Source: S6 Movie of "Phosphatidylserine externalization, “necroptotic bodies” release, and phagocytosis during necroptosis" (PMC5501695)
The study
The authors induce two regulated forms of cell death, apoptosis and necroptosis, in several cell lines and in mouse macrophages, and follow phosphatidylserine on the cell surface and the permeability of the plasma membrane.

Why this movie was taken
It is one of a set on HaCaT human keratinocytes (untreated, apoptotic stimulus, necroptotic stimulus, necroptotic stimulus plus inhibitors). Here the cells get TNFα plus a SMAC mimetic ("TS"), without a caspase inhibitor; this is the apoptotic stimulus. Cells were seeded overnight at 30,000 per well in a 96-well plate, then given fresh medium with the stimulants and both dyes. Annexin V-FITC (green) binds phosphatidylserine; propidium iodide (PI, red) cannot cross an intact membrane and stains nucleic acids once it gets in. Single panel: both colours over a transmitted-light image, taken in an IncuCyte ZOOM. One image every 30–45 min, 16 frames; no clock or scale bar is visible in the first and last frames.

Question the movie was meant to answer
Do cells given this stimulus take up annexin V, PI, both or neither, and when does each label appear in individual cells?

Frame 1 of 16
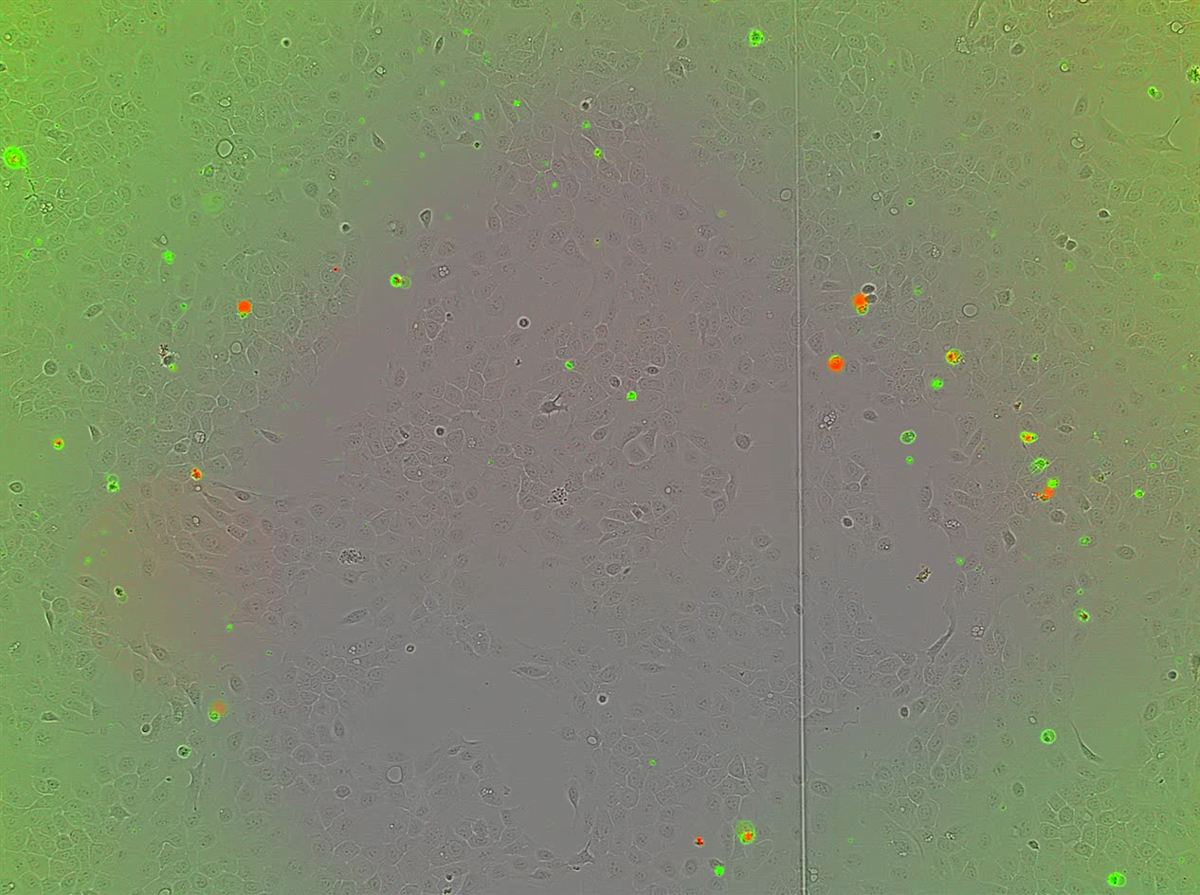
HaCaT keratinocytes form an adherent epithelial sheet, and nearly all are still alive: they lie flat and polygonal against their neighbours, with visible nuclei and nucleoli and almost no annexin V or PI, though the sheet still has gaps. In healthy cells, flippases keep phosphatidylserine on the inner leaflet, and the intact membrane excludes PI.

From other work, TNFα normally favours survival because cIAP proteins ubiquitinate RIPK1 at the TNF receptor. The SMAC mimetic removes cIAPs, so RIPK1 can assemble with FADD and caspase-8. With caspases uninhibited, caspase-8 restrains necroptosis and activates executioner caspases, which inactivate flippases and switch on scramblases such as Xkr8. Phosphatidylserine should then surface before the membrane fails; the movie tests that order cell by cell.

A scattered minority is already dying or dead. Some small, rounded cells and fragments bind annexin V alone, while others also carry PI, so their membranes have failed. A few shrunken or beaded cells carry neither label clearly. These are probably mostly losses from seeding and medium change, since a response to the stimulus would be early, but one frame cannot show which label came first. The broad haze toward the edges is uneven background, not phosphatidylserine exposure across the sheet.

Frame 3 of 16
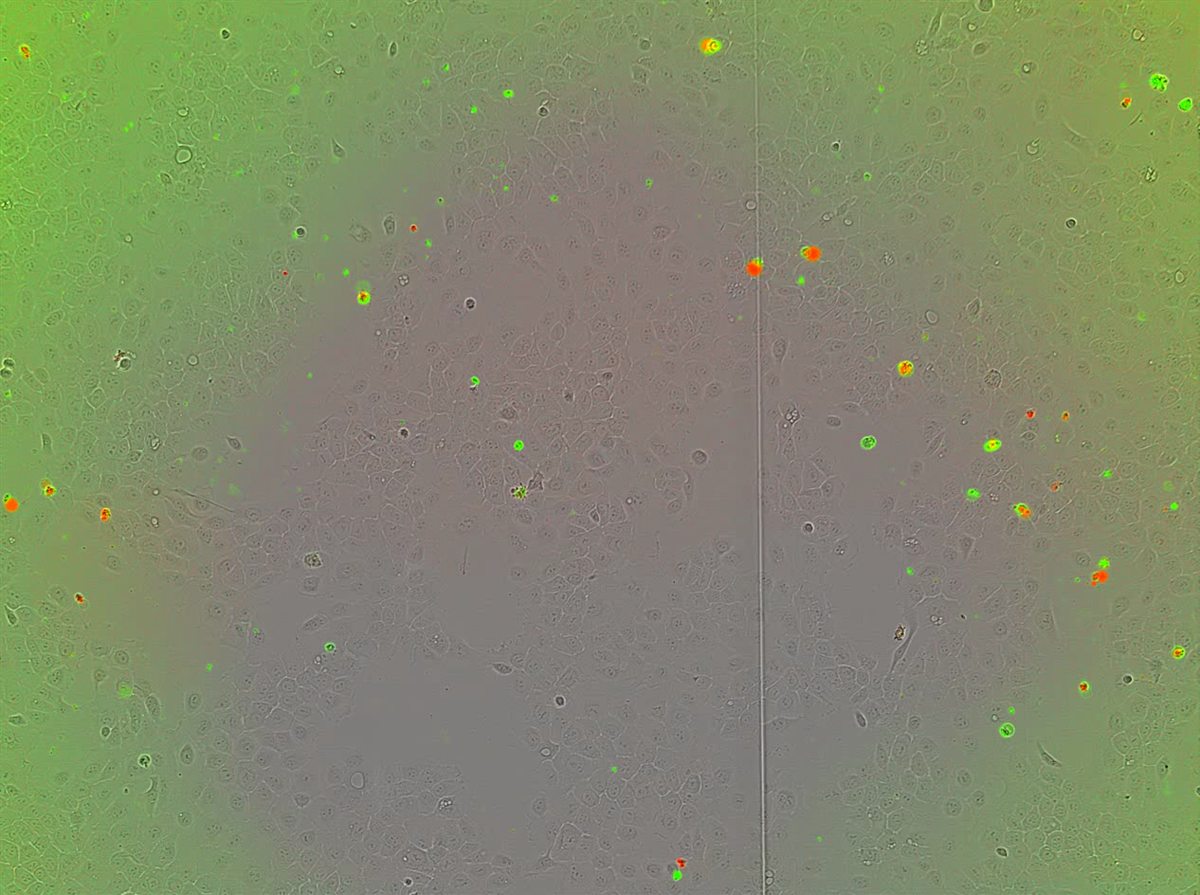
The stimulated HaCaT sheet has not yet entered widespread death. Most cells remain flat, joined and label-free after two intervals, and some spread into the gaps between them, as untreated HaCaT cells do. The two intervals are nominally 60–90 min, but attached cells barely change between frames 1 and 2 and clearly reshape by frame 3, so the first was probably short. RIPK1–caspase-8 complexes may already be assembling, but with no visible change in most cells this is only a guess.

A few already dying cells begin to answer the order question. One rounded cell near the edge of the field shows only annexin V in frames 1 and 2, then has PI in the same place. Its phosphatidylserine was probably exposed before its membrane failed, as expected for late apoptosis without phagocytes to clear it, though a PI-positive floater settling against it could look the same. At least two other annexin V-positive cells still exclude PI, so exposure can outlast this interval without rupture. A beaded, unlabelled cell in the central sheet also seems to have acquired annexin V, though its position has shifted.

Several brightly PI-positive bodies drift relative to the attached sheet; these are detached dead cells, so their new positions do not mark new deaths.

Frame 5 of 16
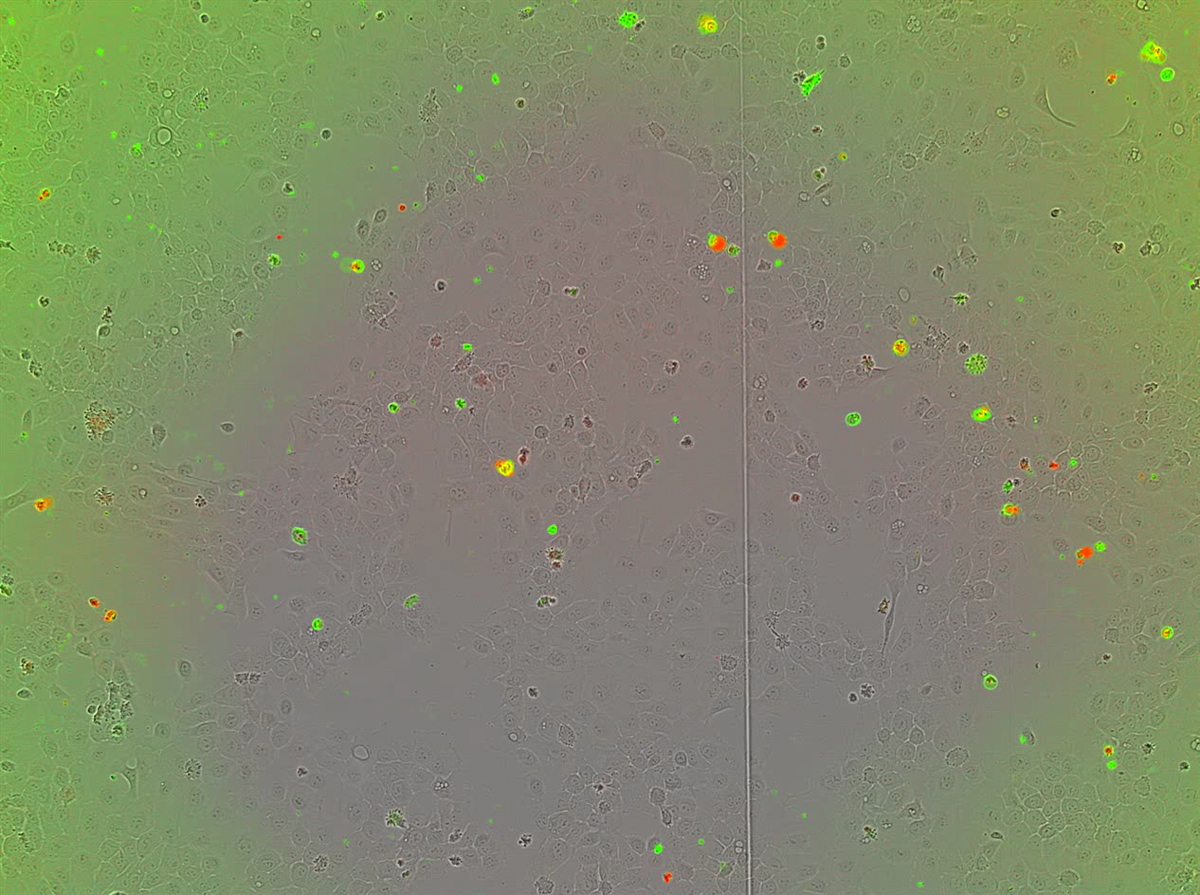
The HaCaT sheet has now entered widespread apoptosis, 2–3 hours into the movie. Between frames 4 and 5, many flat cells shrink, pull away from their neighbours and bleb, while others beside them stay spread. In other systems, caspase-3 cleaves ROCK1, and the resulting actomyosin contraction drives such blebbing. The staggered timing probably reflects when each cell's caspase-8 signal crosses threshold.

Most newly blebbing cells still lack clear annexin V and PI, so contraction precedes detectable phosphatidylserine exposure, though weak binding could be missed. One granular, rounded cell right of centre is unlabelled in frame 3, blebs in frame 4 and carries annexin V over its blebs, without PI, in frame 5. A beaded cell left of centre also gains annexin V without PI.

The central annexin V-positive cell noted earlier gains PI by frame 4, within one interval, whereas another annexin V-positive cell still excludes PI. Membrane failure therefore follows exposure after a variable delay.

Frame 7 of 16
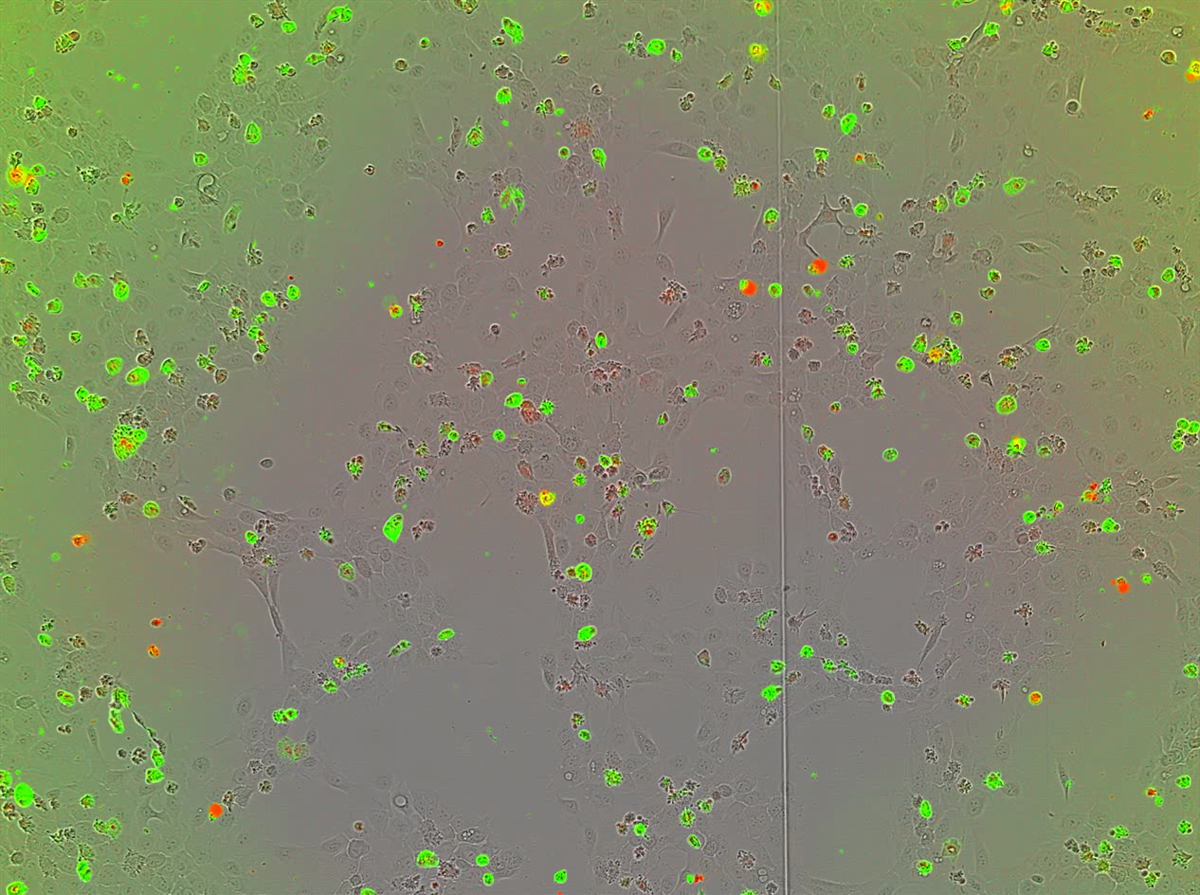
Phosphatidylserine exposure now follows the contraction wave as apoptosis spreads through the HaCaT sheet about 3–4.5 hours into the movie. Cells or fragments with annexin V alone rise from roughly 20 in frame 5 to roughly 100 in frame 7, while clearly PI-positive ones stay near 20, so most newly exposed membranes still hold. This probably reflects caspases disabling flippases and activating scramblases.

Single cells show the order. A beaded, unlabelled cell left of centre in frame 5 is smooth and strongly annexin V-positive in frame 6, and still lacks clear PI in frame 7. Nearby cells blebbing without label in frame 6 become annexin V-positive by frame 7. Exposure thus follows visible blebbing by roughly one interval, although many other blebbing cells remain unlabelled.

Membrane failure lags and varies: an annexin V-positive cell toward the lower right becomes clearly PI-positive, while one right of centre still excludes PI. A few cells take another course. Two touching flat cells below the left-hand gap gain faint annexin V over their whole bodies and PI in their nuclei together in frame 6, without visible blebbing, and are brighter in frame 7; they probably leaked while still spread. Faint reddish tints in dense cells are too weak to call PI entry. Surviving neighbours stay flat or stretched across widening gaps, so cells still commit asynchronously.

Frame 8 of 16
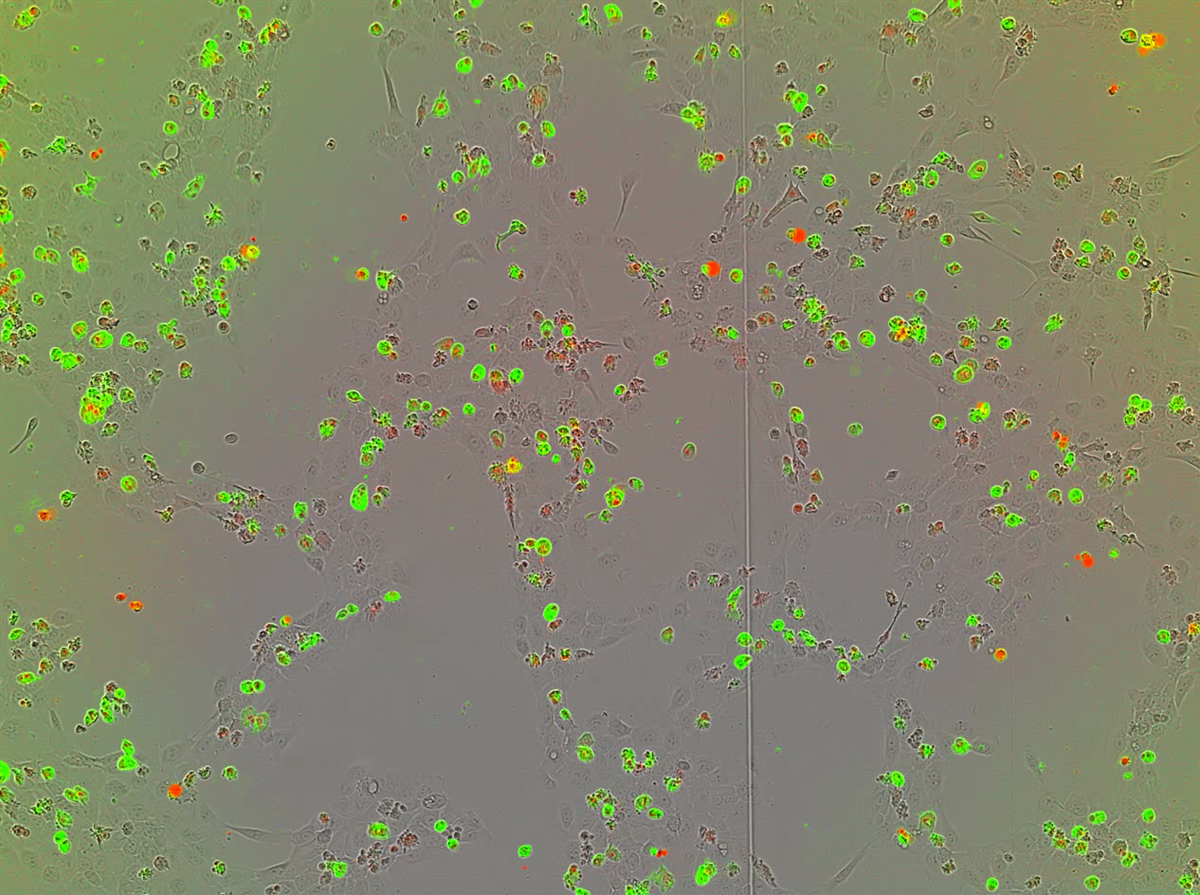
Phosphatidylserine exposure keeps pulling ahead of membrane failure as more HaCaT cells contract, about 3.5–5.3 hours into the movie. At the left of the sheet, at least three beaded cells with little or no label in frame 7 carry annexin V now, while the background haze there has not risen. Another cell with only weak annexin V becomes strongly positive while still holding thin processes, probably retraction fibres left as it shrinks off its attachments. Phosphatidylserine can therefore surface before a cell fully rounds up or detaches.

Clear PI entry remains much rarer. One round annexin V-positive cell beside the left-hand gap now overlaps strong PI signal, consistent with rupture, although a PI-positive body settling against it is possible. The large annexin V-positive cell below that gap still has no clear PI. One cell breaks the usual order: a spread cell beside two PI-bright floaters, still attached by long processes and without clear annexin V, now has PI confined to its nucleus, faint in frame 7. Its membrane has probably leaked before detectable exposure. Small reddish cores in other annexin V-positive cells may be early leakage but remain ambiguous. Flat, unlabelled cells persist between dying ones, so commitment is still staggered.

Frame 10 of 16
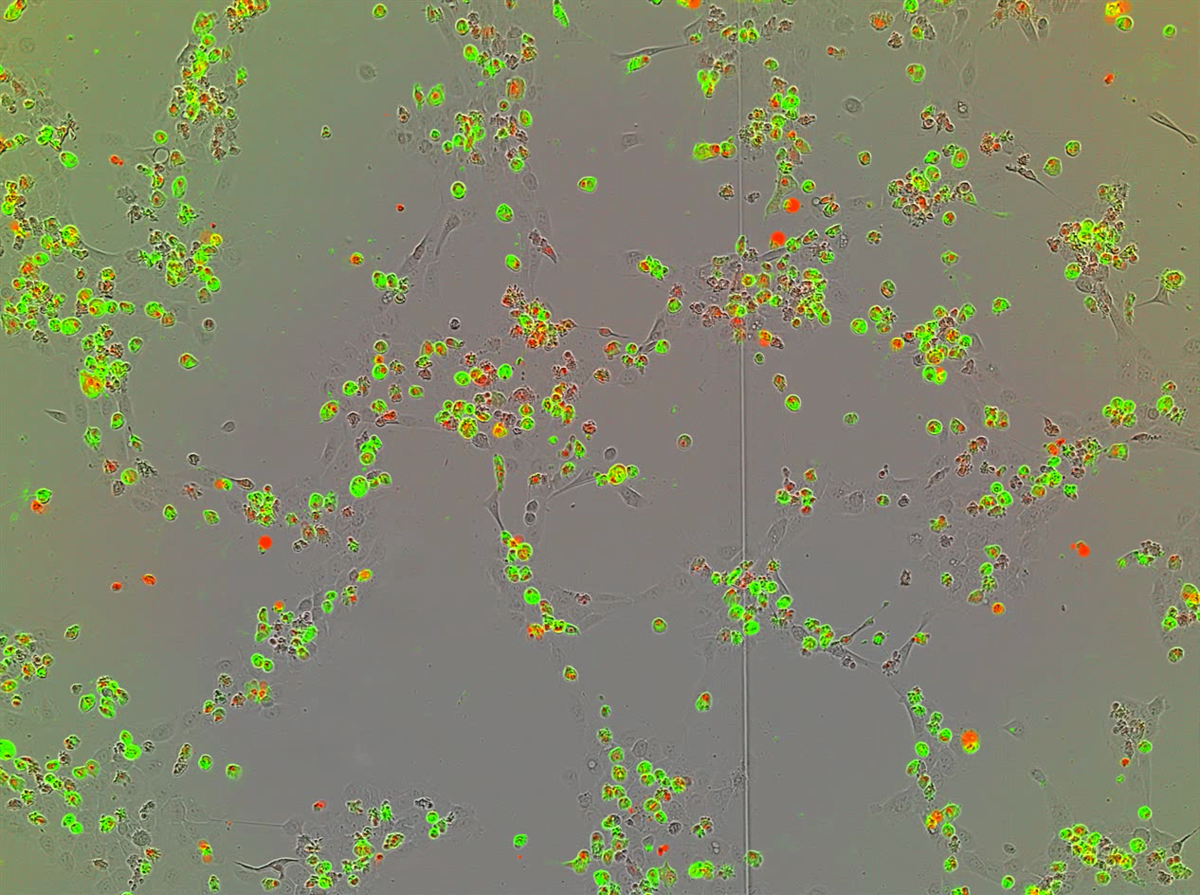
The HaCaT population is moving from phosphatidylserine exposure into membrane failure, about 4.5–6.8 hours into the movie. Red PI cores now sit inside the annexin V rims of many rounded cells, and because they sharpen while the central haze fades, at least some of the ambiguous cores noted earlier were probably early PI entry. One isolated cell beside the left-hand gap fits the order: beaded with annexin V in frame 8, it rounds up and holds a small, dim PI core in frames 9 and 10. A large annexin V-positive cell across the gap rounds up yet still excludes PI, so the delay remains variable. Most cores are dimmer than the PI-bright floaters, perhaps because permeability is still partial.

The opposite order also occurs. The spread cell beside the PI-bright floaters keeps its PI-positive nucleus, and annexin V becomes visible over its body only in frames 9–10; once a membrane leaks, annexin V can also reach phosphatidylserine on the inner leaflet.

New exposure continues too: beaded cells below the gap become an annexin V-positive cluster. The sheet itself breaks into clumps and strands, probably as contracting cells lose anchorage but stay attached to neighbours, while unlabelled survivors stretch between them.

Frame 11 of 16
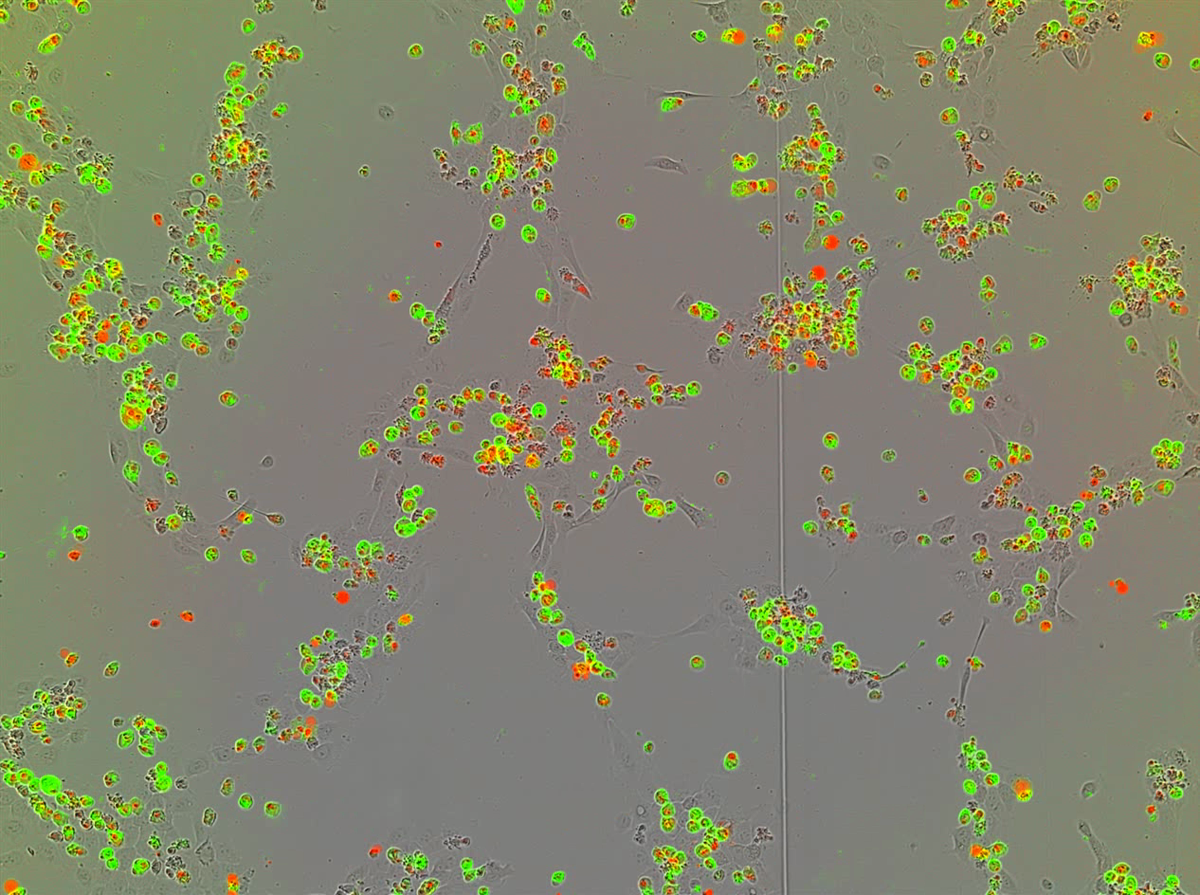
Membrane failure is spreading through the contracted HaCaT clumps about 5–7.5 hours in. The clump right of centre gains many more PI cores among its annexin V rims, and in the central clump a few cells go from mainly annexin V to strong PI overlap. The isolated cell beside the left-hand gap keeps its core, now larger, so its leak was not transient; PI probably keeps binding nucleic acid as the membrane gives way. The large annexin V-positive cell across the gap still excludes clear PI, so rupture remains uncoupled in time from exposure.

Shape changes continue in unlabelled cells. A long, smooth survivor above the gap becomes a thin, beaded strand with no clear annexin V; it may be starting to die, but blebbing alone does not prove commitment. A clump lower right of centre tightens and carries denser annexin V. Some cells take up PI without clear annexin V: an attached spindle-shaped cell above the central clump has a much larger, brighter PI core than in frame 10 and no annexin V above background, so annexin V does not come first in every cell. The whole field has shifted together, so this displacement is not migration.

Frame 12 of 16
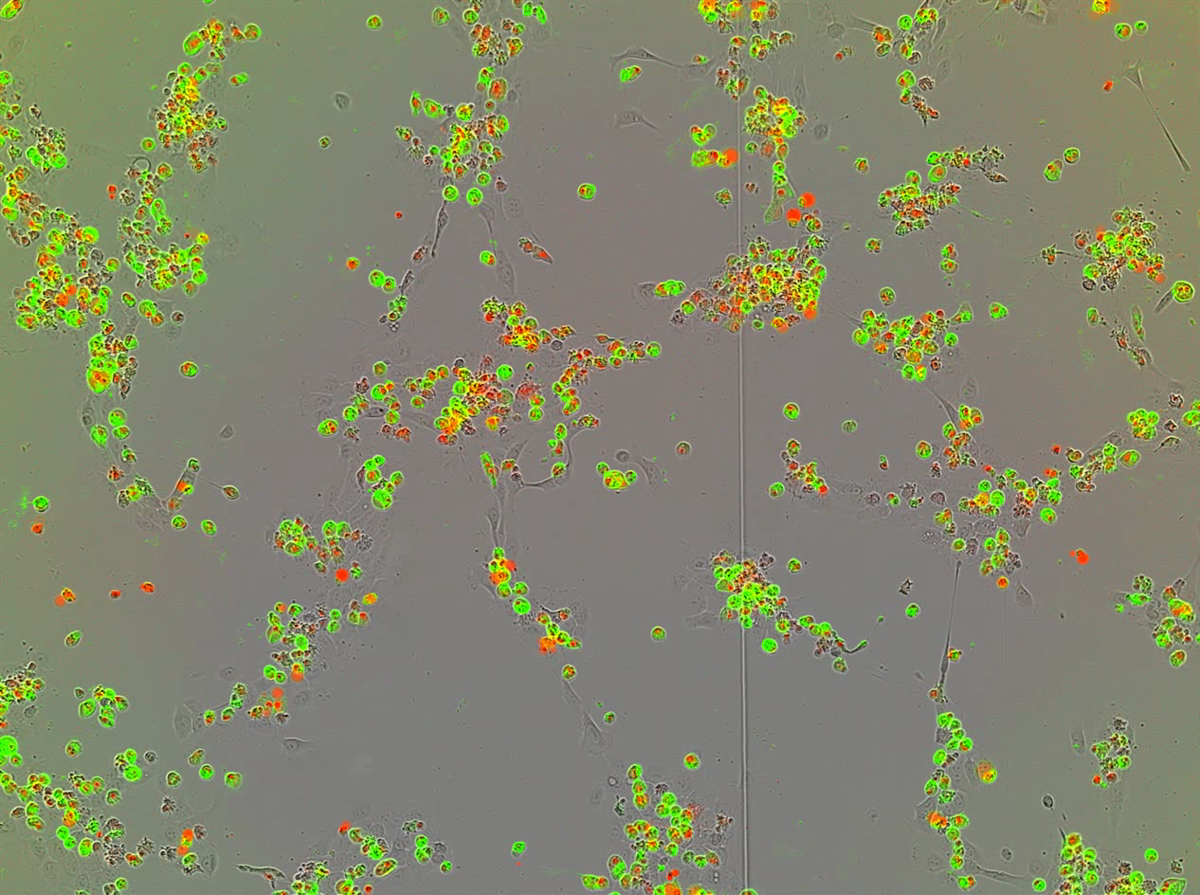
The HaCaT population is mostly progressing through late apoptosis, about 5.5–8.3 hours in, with few flat cells left to commit. The clump right of centre packs tighter, and annexin V rims now surround more of its PI cores, so exposure and membrane failure increasingly coincide there. In the central clump, a large round annexin V-positive cell still excludes clear PI, so its membrane outlasts those of its neighbours.

The exceptions to annexin V first persist. Above that clump, the attached spindle-shaped cell keeps its PI core without clear annexin V, and the beaded cell touching it gains a clearer core. Weak exposure may be missed, but some cells may rupture by another route.

The strand above the gap separates into slimmer bodies. Its upper part loses most of its beading and stays annexin V-negative, so its blebs may have retracted. Below the central clump, a branched survivor thins into a smooth, unlabelled arc, probably pulled by contracting neighbours or shrinking itself.

